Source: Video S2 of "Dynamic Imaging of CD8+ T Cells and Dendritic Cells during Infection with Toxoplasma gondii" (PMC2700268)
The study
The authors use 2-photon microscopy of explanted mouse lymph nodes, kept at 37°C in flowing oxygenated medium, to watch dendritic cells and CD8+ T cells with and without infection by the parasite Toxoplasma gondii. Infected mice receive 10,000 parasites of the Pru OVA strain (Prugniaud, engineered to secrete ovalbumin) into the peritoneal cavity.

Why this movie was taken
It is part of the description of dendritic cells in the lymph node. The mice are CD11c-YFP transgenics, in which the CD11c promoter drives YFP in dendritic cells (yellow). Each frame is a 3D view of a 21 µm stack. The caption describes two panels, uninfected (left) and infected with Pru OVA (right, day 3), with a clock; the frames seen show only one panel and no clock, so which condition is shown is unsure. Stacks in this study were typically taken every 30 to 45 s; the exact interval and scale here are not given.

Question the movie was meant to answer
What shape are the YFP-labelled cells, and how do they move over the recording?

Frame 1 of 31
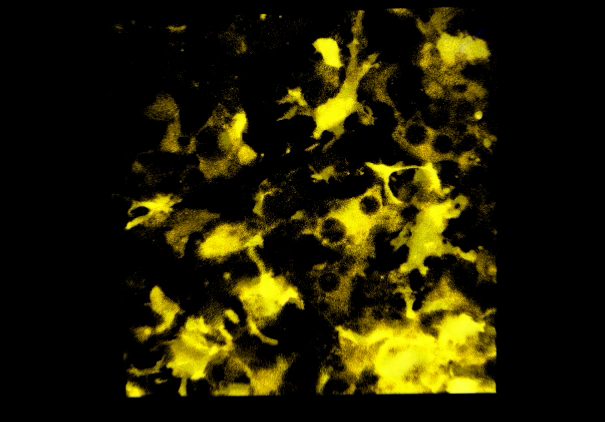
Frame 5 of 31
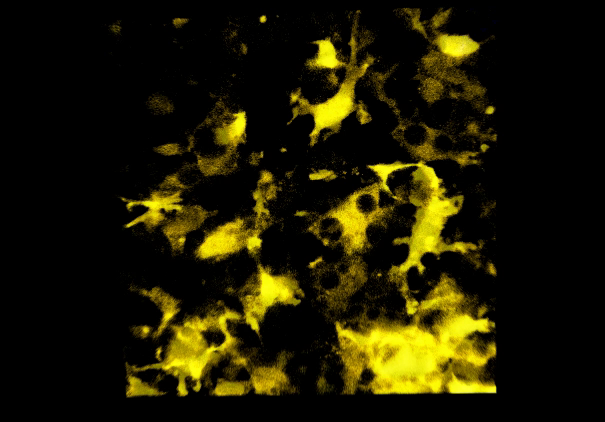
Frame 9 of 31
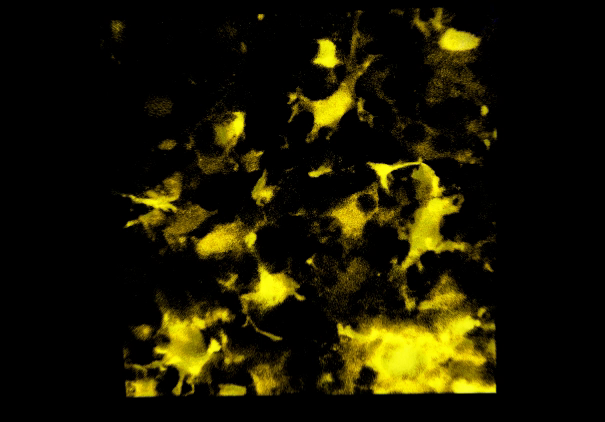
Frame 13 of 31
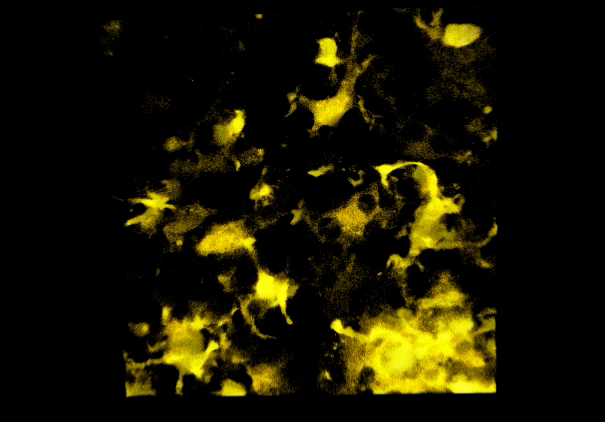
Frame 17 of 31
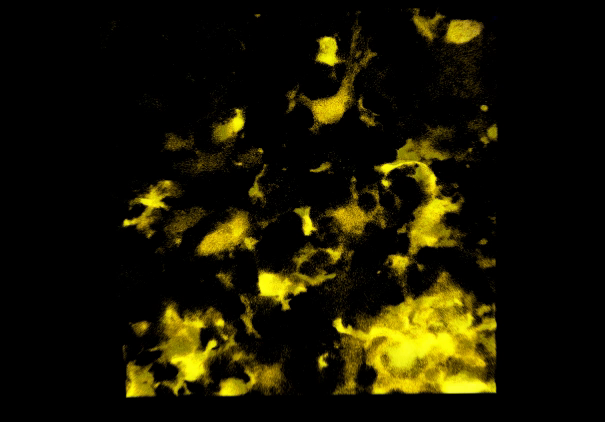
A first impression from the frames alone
Round gaps of similar size occur mainly in dim, diffuse cells. Frames: the smooth circular gaps in frame 1 lie in weakly labelled, grainy cells and have similar diameters. The brightest branched cells show irregular bays instead. These dim cells remodel little and fade early, apart from late arms on the central cell. Established knowledge: CD11c-YFP also labels some macrophages. Inference: the gap-bearing cells could be a separate class, such as macrophages holding ingested cells or vacuolated dendritic cells, instead of probing dendritic cells seen at another depth. Saturation could hide gaps in bright cells, and an optical cut through a nucleus poor in YFP is also possible.

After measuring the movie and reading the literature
Round holes are the paper's dendritic-cell vacuoles
Five smooth round dark holes seen in glowing immune cells of one infected lymph node are in an image the authors already published to show infection-induced vacuoles, and the idea that the holes mark a separate class of dim cells remains unproven.

What kind of cell carries the round holes could not be tested: the movie has no marker, no scale and clipped brightness. What can be tested is whether the holes are real, whether they keep to dim cells, and whether they are already known.

They are real. All five holes in frame 1 measure 19-24 pixels by edge fit; four contours have circularity 0.80-0.98, and the fifth leaks into its neighbour. One hole in the central cell stays within about 3 pixels and keeps its size to frame 21. The others are followed for less time, because their hosts fade.

The brightness rule is unresolved. A detector run over the whole movie found 13 sites with rounded gaps. Eight had rims below the median YFP level and five above; only one was in the brightest quarter, and three of the four roundest tracks were below the median. This leans towards the first reader. But the upper central host is bright (213 of 255), the brightest areas are 43-59% clipped, and one gap in brighter material emerges as its floor drops from 154 to 3. Clipping and overlap could make the lean. The behavioural part does not hold: three gap hosts changed outline as much as five other cells, and two of three dim areas without gaps faded as fast.

The paper already shows these holes. Frame 1 is the infected, day 3 image in Fig 5B. The authors describe vacuolated cells after infection and count them in Fig 5C, about 57% against 32% in uninfected nodes. Fig S3 shows that an uninfected cell can be vacuolar too, and the text says most are uninfected and blames inflammation. Figs 6 and S2 add no vacuole measure.

Evidence against a simple infection reading: Video S6, also infected and at day 3, gave one detector track, Video S5 four, against 15 here. Videos S3 and S4 are too coarse.

What fills the holes is unknown. They are about as wide as YFP cell bodies, and labelled T cells elsewhere are 0.7-0.9 of body width, so whole enclosed cells remain possible. A bright cell wraps arms round a dark space once, in frames 15-17. Yet none of the five hole tracks in S5 and S6 held labelled T-cell signal. A nucleus could explain one hole per cell, but the central cell appears to hold two.

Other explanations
1. Unlabelled cells held or wrapped by YFP cells (0.35 for at least some gaps; not exclusive of 'vacuoles' judged by shape). For: gaps (19-24 px) match the inscribed width of YFP bodies (18-21 px), and GFP T cells in S5 and S6 (17 px) are 0.7-0.9 of YFP body width, assuming DCs of equal size and no scale; a bright cell wraps arms round a dark space in frames 15-17 (1 event). Against: one gap stays put for 21 frames, four for about 5-11, while most lymphocytes crawl; in S5 and S6 none of 5 hole tracks held green T-cell signal, though most lymphocytes there are unlabelled.
2. Separate macrophage class with ingested cells (0.15). For: CD11c reporters also label some macrophages (established knowledge); the roundest gaps lean to dimmer hosts (3 of 4 tracks). Against: no marker; low remodelling and special fading fail; one of 3 hosts is not dim.
3. Host nucleus (0.1 for most; possible for one per cell). Against: two gaps in the central cell and two in the upper right, if each is one cell; a YFP cell in S6 has only a slightly altered central spot (1 cell); YFP normally enters nuclei (established knowledge).
4. Parasites in the holes (0.03). Against: the paper found infected DCs rare and most vacuolated DCs uninfected; Fig 6C gives 0.73% T. gondii-positive CD11c+ cells at day 3.
5. Pure display artefact (0.03): the fits are stable over frames.

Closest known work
PMC2700268 (source, opened) is nearest: same field, same gaps; differs in not relating them to brightness or cell class. What is left as new is only a weak, untested lean of the roundest gaps to dimmer hosts. PMC7614509 (opened, passages): tingible body macrophages in mouse lymph nodes are non-migratory and catch dead-cell fragments; similar as sessile phagocytes, different in reporter, site and in seeing fragments rather than whole cells. PMC3606384 (search text only): two-photon CD11c+ cells in influenza; no vacuole result seen. PMC4446200 (search text only): infected NK-cell motility in T. gondii infection.

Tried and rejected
A first census of enclosed dark spots was too permissive (26 in frame 1) and is not used; the stricter one replaced it, yet missed two of five visible gaps for three frames. My earlier view that the dim-cell link fails outright was too strong: the stricter count is mixed. Contours fail where gaps leak, and the edge fit loses dim gaps after about frame 13. No scale bar, so size rests on YFP bodies. Video S1 not opened (T cells only). Searches gave nothing closer.

